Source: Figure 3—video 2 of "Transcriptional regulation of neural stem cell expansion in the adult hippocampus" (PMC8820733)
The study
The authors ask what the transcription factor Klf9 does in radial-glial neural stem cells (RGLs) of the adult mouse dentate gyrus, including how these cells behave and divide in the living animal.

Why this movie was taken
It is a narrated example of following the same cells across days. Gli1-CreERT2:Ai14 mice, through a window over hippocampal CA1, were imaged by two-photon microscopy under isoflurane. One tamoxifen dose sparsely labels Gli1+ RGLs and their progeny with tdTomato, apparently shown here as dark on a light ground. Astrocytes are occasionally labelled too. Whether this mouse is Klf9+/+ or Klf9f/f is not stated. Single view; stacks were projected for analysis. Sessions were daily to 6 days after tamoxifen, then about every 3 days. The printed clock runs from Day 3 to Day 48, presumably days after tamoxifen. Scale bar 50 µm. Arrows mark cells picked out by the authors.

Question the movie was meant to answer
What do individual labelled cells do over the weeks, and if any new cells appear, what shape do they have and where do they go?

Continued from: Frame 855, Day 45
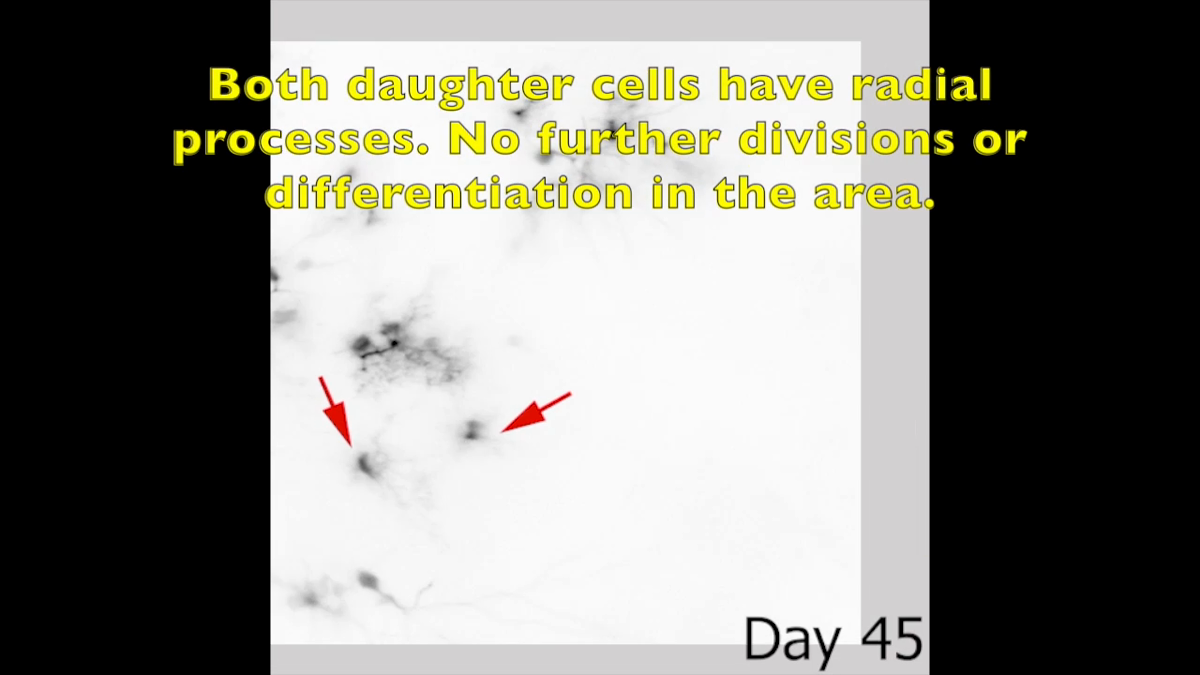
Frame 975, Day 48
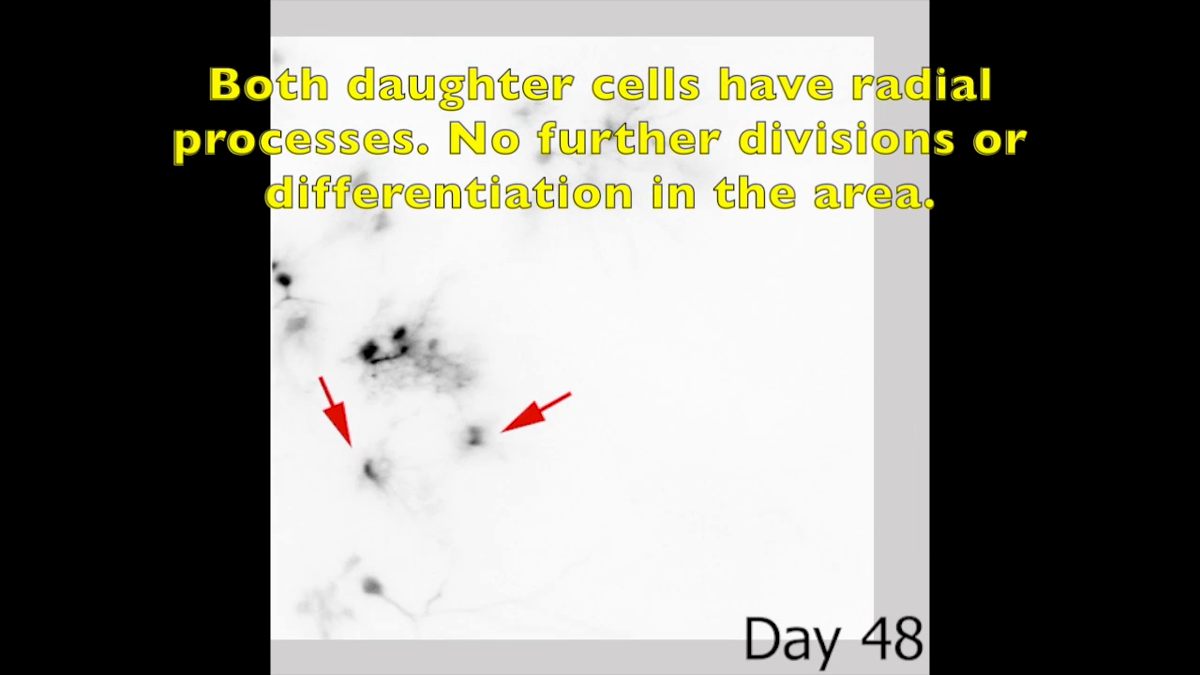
The marked radial glia and any daughters end the record settled. At Day 48 both hold their places, with no new labelled soma beside them and none leaving. The lower right-hand cell keeps its two peaks about 6 µm apart, now about 15 days after its lobe first appeared and with the second at roughly three quarters of the first. That fits a self-renewing division followed by a pause, as the authors read it. Other intravital work calls it long-term self-renewal only after more than 30 quiet days [PMC10154232], longer than this record. The lower cell keeps its curved soma and the faint ring beside it, so the ring is a lasting structure, still not identifiable as a second body.

The bottom-most cell keeps its bent process and side branch. This weakens a sampling artefact and favours a neuronal cell, though its founder is still unknown.

The trio's left-hand and upper somata are darker and rounder, and a small rounded body, perhaps an astrocyte soma, stands out in the bushy arbor. The upper-right cells pale meanwhile, so uneven depth sampling probably explains both. The dark soma at the left edge was partly visible before, so it is not a birth.

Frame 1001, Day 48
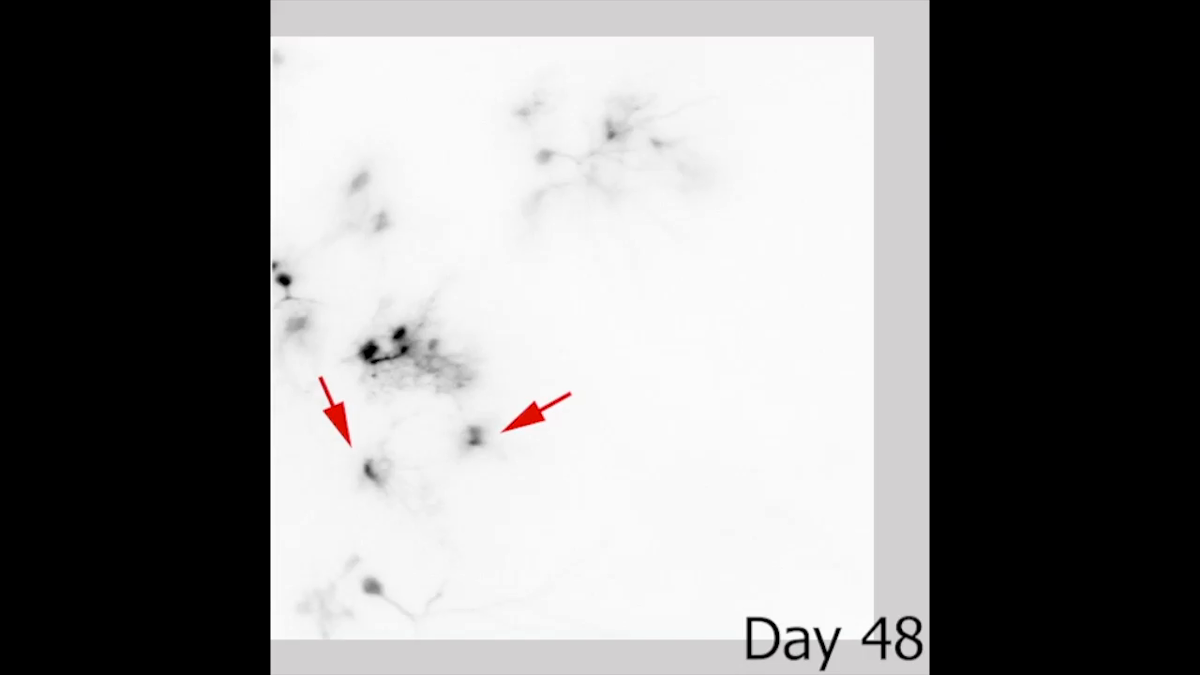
No biological time passes here: the same Day 48 session stays on screen, and the marked radial glia are unchanged, so this is not further evidence of quiescence.

The upper-right cells, partly hidden before, are now uncovered. One has a compact, round soma with a single process running toward a spray of fine branches around its neighbours. Only a faint patch was seen at this place in the weeks before Day 36, so the soma has either become better sampled or matured there. That shape would fit an immature neuron with one main dendrite, like the bottom-most cell, but the branches overlap in projection and could belong to radial glia or astrocytes.

Taken together, the authors' account is that the founders waited weeks and then divided into daughters that stayed beside them with radial processes, as in self-renewal. These projections support the long wait and the staying put. At the lower right-hand founder they also support a second body, which first showed as a lobe at Day 33, was clearly larger from Day 36 and remained about 6 µm from its partner to the end. At the lower founder they show no resolved second body. They do not show the daughters' processes, and they cannot test Klf9's role.

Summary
Adult dentate radial-glial stem cells (RGLs) anchor their somata in the subgranular zone and, in other work, mostly stay quiescent. When activated, they can self-renew or produce neuronal progenitors or astrocytes. Tamoxifen labels Gli1+ cells permanently with tdTomato, and their progeny inherit it. The opening title calls this field an example of symmetric division.

The trio and the lower right-hand cell held their relative places from Day 3 to Day 48. The marked lower cell was not detectable at Day 3, was a faint spot in its final place from Day 4 and a clear soma from Day 12. The cell just below the trio was lost from view between Days 6 and 9 and did not return.

The authors report budding in a caption spanning Days 21 to 36, then daughters that have radial processes and stay close without dividing again. The lower right-hand cell was one compact body with a faint fringe to Day 30, showed a lobe at Day 33, was clearly enlarged on that side from Day 36, and had two peaks about 6 µm apart from Day 42 to Day 48. No labelled soma was seen leaving either marked cell. Meanwhile, the trio's bushy arbor and a neuron-like cell lower down became clearer.

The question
Largely for one cell, partly for the other. The frames from Day 3 to Day 30 show that labelled cells, including the lower right-hand RGL, can stay single and in place for weeks. Between Days 30 and 36 that RGL gained a second, rounded body, which then stayed against it for about two weeks, consistent with a compact daughter that neither migrated nor divided again. In the study's companion movie of asymmetric division, by contrast, the authors describe further divisions, migration away from the mother cell and neuronal shapes, and many small labelled bodies fill the field within weeks.

Mitosis is not caught, the two bodies never fully separate in projection, and a swollen process base is not excluded. The lower marked cell gives no resolved second body, only a faint ring beside a curved soma at Days 45 and 48. That the daughters have radial processes, which supports self-renewal, rests on the authors' text. With genotype unstated, the movie cannot show what Klf9 does.

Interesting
1. The bottom-most cell, far from the marked pair, is a faint smudge at Day 21, but by Day 36 has an oval soma with a bent process about 37 µm long; finer branches beyond the bend are clear by Day 42. It could be a maturing adult-born neuron from an unmarked founder. Moderate confidence in neuronal shape, low in growth, since the length to the bend hardly changed from Day 36 and imaging improved. Test: stain afterwards for doublecortin and Prox1, and trace the process in full stacks.

2. The cell just below the trio lengthened toward the trio at Day 6 and was not seen again from Day 9, even when its neighbours were much clearer. It could have died and been cleared, or moved. It did not become the marked lower cell, because both were visible in separate places from Day 4 to Day 6. Moderate confidence in real loss, low in its cause. Test: check all depths around Days 6 to 9, then image more often with labelled microglia.

3. The unmarked trio gained distinct rounded bodies within a bushy arbor by Day 48, and two small bodies in a row above it were clear at Days 30 to 36 but gone by Day 45. These could mean an unreported division, passing migratory cells, or astrocyte somata and branches drifting in and out of the sampled depth. Low confidence in division. Test: resolve the somata in three dimensions, give EdU, and stain for S100β, Sox2 and doublecortin.

